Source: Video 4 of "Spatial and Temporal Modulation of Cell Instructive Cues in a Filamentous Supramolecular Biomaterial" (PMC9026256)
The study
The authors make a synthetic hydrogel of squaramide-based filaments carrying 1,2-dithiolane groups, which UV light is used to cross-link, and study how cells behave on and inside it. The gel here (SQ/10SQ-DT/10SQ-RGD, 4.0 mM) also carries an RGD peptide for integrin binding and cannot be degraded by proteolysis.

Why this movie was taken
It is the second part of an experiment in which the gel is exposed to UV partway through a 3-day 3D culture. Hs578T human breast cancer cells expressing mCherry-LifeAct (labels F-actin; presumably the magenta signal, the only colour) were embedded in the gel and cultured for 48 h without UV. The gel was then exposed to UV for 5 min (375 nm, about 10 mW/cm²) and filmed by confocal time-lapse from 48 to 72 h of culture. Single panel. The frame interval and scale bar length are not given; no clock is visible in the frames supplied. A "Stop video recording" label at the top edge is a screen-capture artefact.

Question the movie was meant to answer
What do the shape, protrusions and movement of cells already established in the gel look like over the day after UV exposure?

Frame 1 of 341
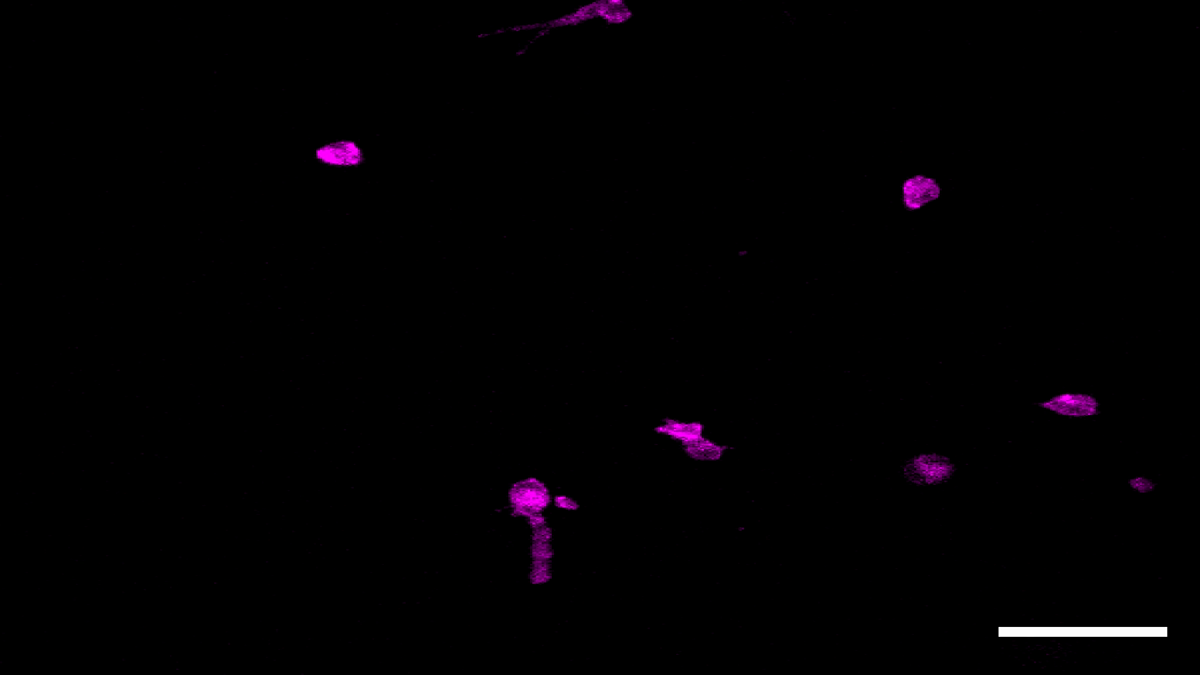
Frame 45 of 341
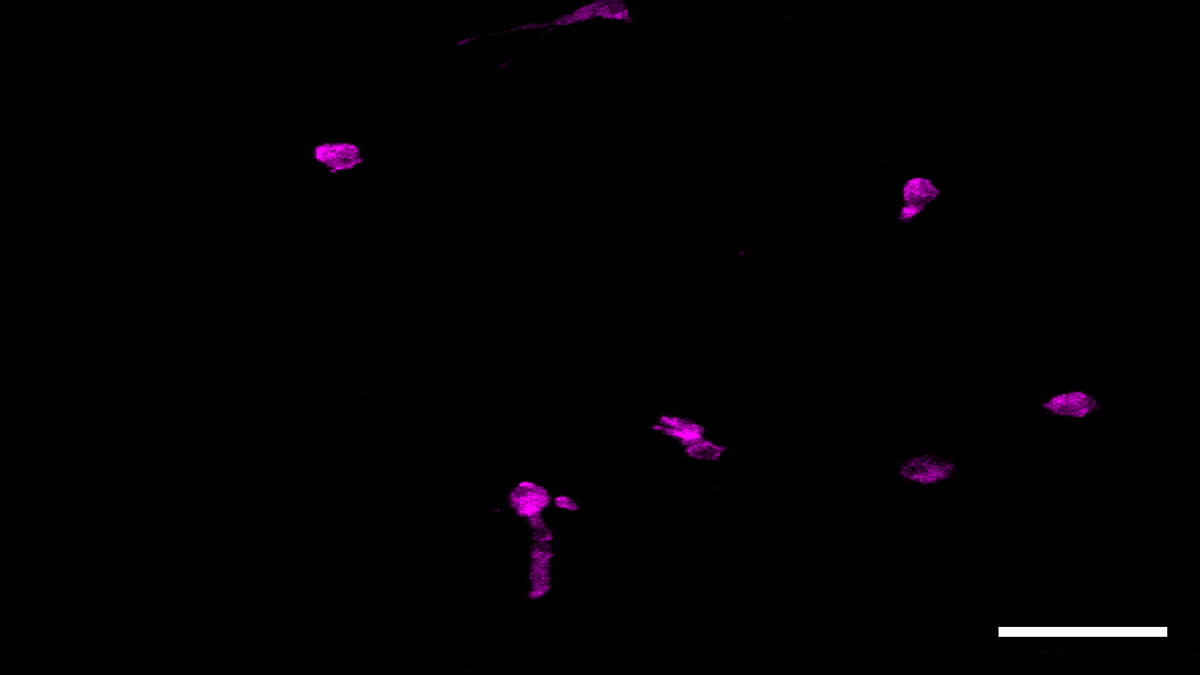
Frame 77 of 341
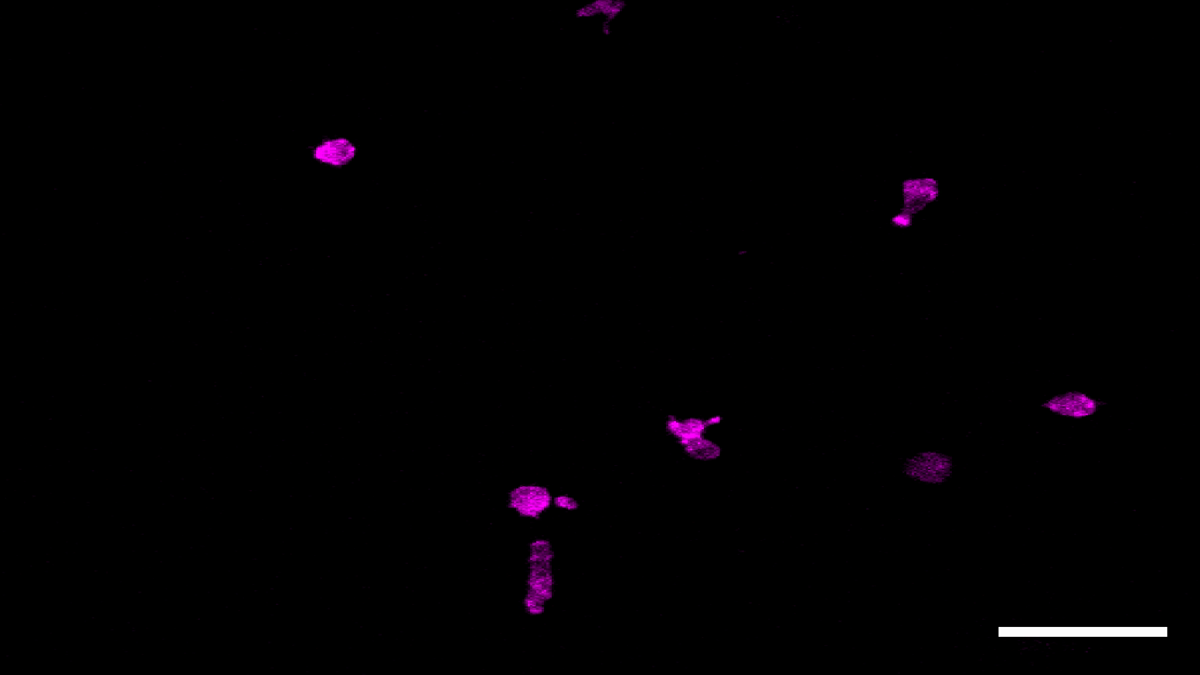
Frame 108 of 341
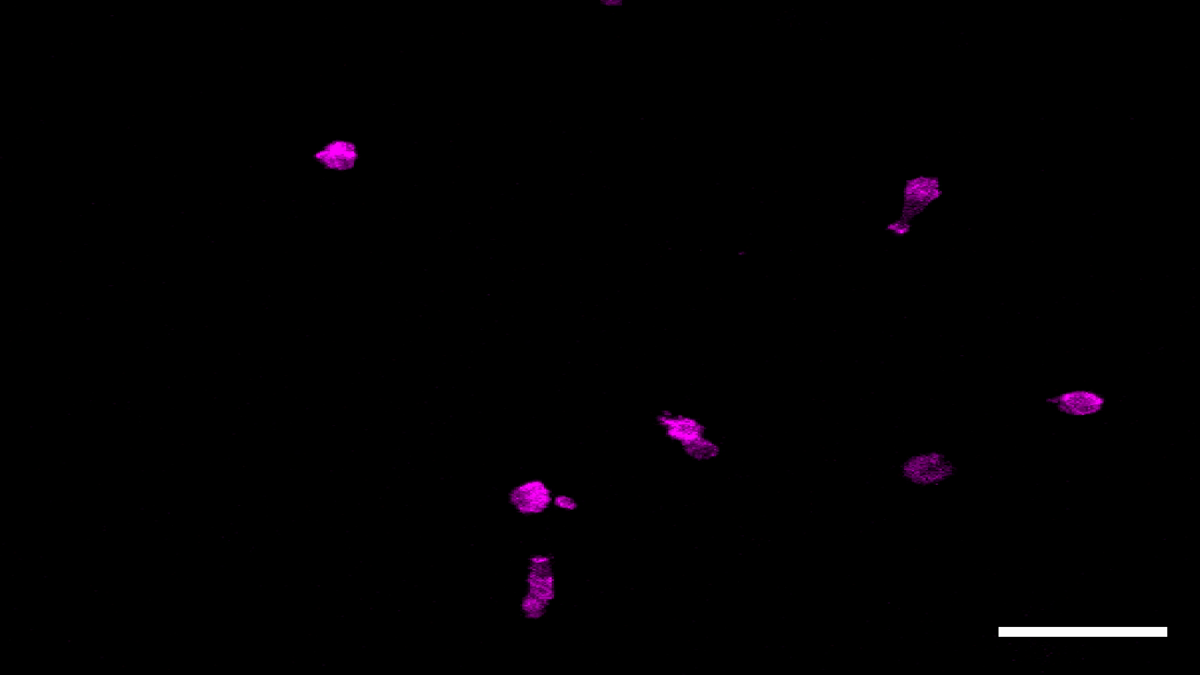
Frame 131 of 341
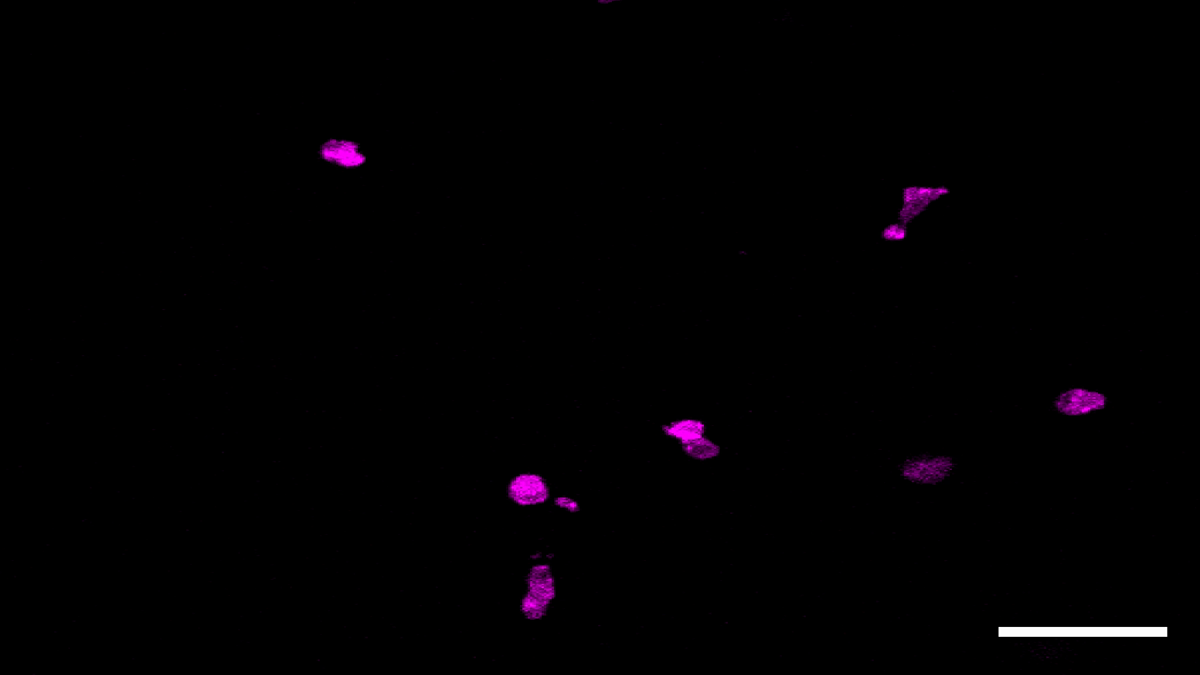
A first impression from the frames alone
A small F-actin-rich cell piece keeps its place for the whole day while its presumed parent leaves and returns. Seen: the piece shows no visible link to the round cell. It stays in the same spot when that cell moves about one and a half diameters away (frames 168-272) and when it comes back beside it (310-340). It is not inert: around frames 126-136, as the round cell first shifts away, it thins, tilts and concentrates LifeAct at its far end. That bright end is clear to about frame 305, then fades once the round cell is adjacent again (320-340). Background from the earlier recording: it is the far end of a process from the round cell. Inference: either a detached, anucleate fragment sustains F-actin for many hours while anchored to RGD filaments, or a tether below detection or outside the optical section still feeds and pulls it. Both are unusual, and the background explains neither. A long-lived gripping fragment could also act as a landmark for the returning cell.

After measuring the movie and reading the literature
Stranded cell-arm tip abruptly shifts its actin
In one case, the swollen tip of a breast cancer cell's arm stayed fixed in a gel with no visible link to the cell for about half a day, and its actin jumped to the far end within one recorded frame as the cell began to leave.

What is not shown comes first. Whether this piece is cut off from its cell, lacks a nucleus or grips the gel cannot be tested on a 10x/0.3 maximum projection with clipped contrast. There is one piece and one abrupt event, with no repeat in 3 other movies.

What is seen is still clear. In the pre-UV recording of the same field the upper of two touching cells puts out arms; one swells at the tip, its neck fades over frames 285-300 and the bulb stays where it was. The piece is therefore an arm tip, not a separate cell. The "round cell" that opens Video 4 is that upper cell overlapping a lower one.

In Video 4 the piece stays within about 4 pixels while the cell's edge goes from 2-5 to about 44 pixels away and returns. About 258 frames are distinct, roughly 21 h at the stated 5 min interval; the piece is clearly apart for about half a day.

Between frames 129 and 130, consecutive distinct images, LifeAct moves from the cell-facing to the far end: the distal/proximal ratio goes from 0.58 to 1.63, then above 2.2, while total signal falls 6%. The change is z=12 for the piece and absent in 7 of 7 other regions, which excludes focus, drift or display causes. It falls as the cell starts to leave, as a breaking or slackening neck would predict (inference). At frames 195-230 no link is detectable, though thin fibres elsewhere are.

Several measurements speak against a simple contact rule. The ratio declines from about frame 210, long before the cell is back. While separated it does not follow distance (Spearman 0.06), and the whole-movie correlation fails a circular-shift test (0.115). In Video 3 the same piece moved its bright end towards the cell without separation. Others speak against severance: a faint process points to the cell in Video 3 frame 304, another tip that looked separate was no longer so a few frames later, and a neighbour's necked bulb was pulled back in. Fading may be bleaching, since static debris lost 62%.

I put neck failure at 55% and a hidden tether at 28%. A second tip in Video 4 faded early and a small body in Video 1 vanished, so persistence is not the rule. The paper shows necked bulbs but, in the parts examined, no stranded piece. Migrasomes and shear-shed fragments are the nearest opened results. The landmark idea is untested.

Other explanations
1. Undetected tether all day (~28%). For: 0.3 NA, clipped background; bulb-and-neck arms are usual here (Figs 4F, S28E,F); tips that look separate can rejoin. Against: comparable fibres are detected, none here; a ~40 px cell movement shifted the piece under 4 px.
2. Tip already severed in Video 3; spontaneous rearrangement with coincident timing (~14%). For: earlier bright-end move with no separation; in frames 134-306 the ratio does not follow the gap (Spearman 0.06, p=0.45) but falls with time (-0.61); whole-movie rho 0.76 gives 0.115 in a circular-shift test, not significant. Against: the only large one-frame jump falls as the cell begins to leave.
3. Tip of a separate whole cell (~2%): its birth as an arm is seen.
4. Debris, focus or display artefact (~1%): signal moves inside the object while 7 of 7 other regions are quiet.
The landmark idea is a separate claim: 1 return, no test possible; re-use of existing channels suffices.

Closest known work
Nearest opened: PMC11473597 (passages), migrasomes/retraction fibres. Same: left behind by migrating cells, integrin-anchored, attached for hours. Differs: 0.5-3 um vesicles on retraction fibres, not a ~15 um actin-rich arm tip. Left as new: one large tip whose actin switches ends in one frame.
PMC12376581 (opened, passages): cancer cells shed nucleus-free 1-11 um fragments. Differs: by shear at capillary bifurcations within seconds; no contact-linked actin switch found in those passages.
Not opened, search openings only: PMC12341899, PMC7500557 (enucleated cells move or polarise), PMC4552846 (anucleate fragments bleb after cutting), PMC6158345, PMC9091308 (3D protrusions; vesicle trails).

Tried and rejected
Tether search along the line to the cell versus 23 control directions: nothing at frames 195-230, though a fibre elsewhere was detected. Bridge while adjacent: inseparable from blur. Focus/drift/splice at frame 130: rejected. Dependence of actin position on distance: not supported (Spearman 0.06 while separated; circular shift 0.115). Fading as biology: not separable from bleaching (debris -62%). Landmark: untestable. Failed steps: checks missed the object; 16, 17 ran out of memory and were rerun. The Video 3 ratio used an approximate 39 px vertical shift between the two recordings, judged from the images and not formally registered.

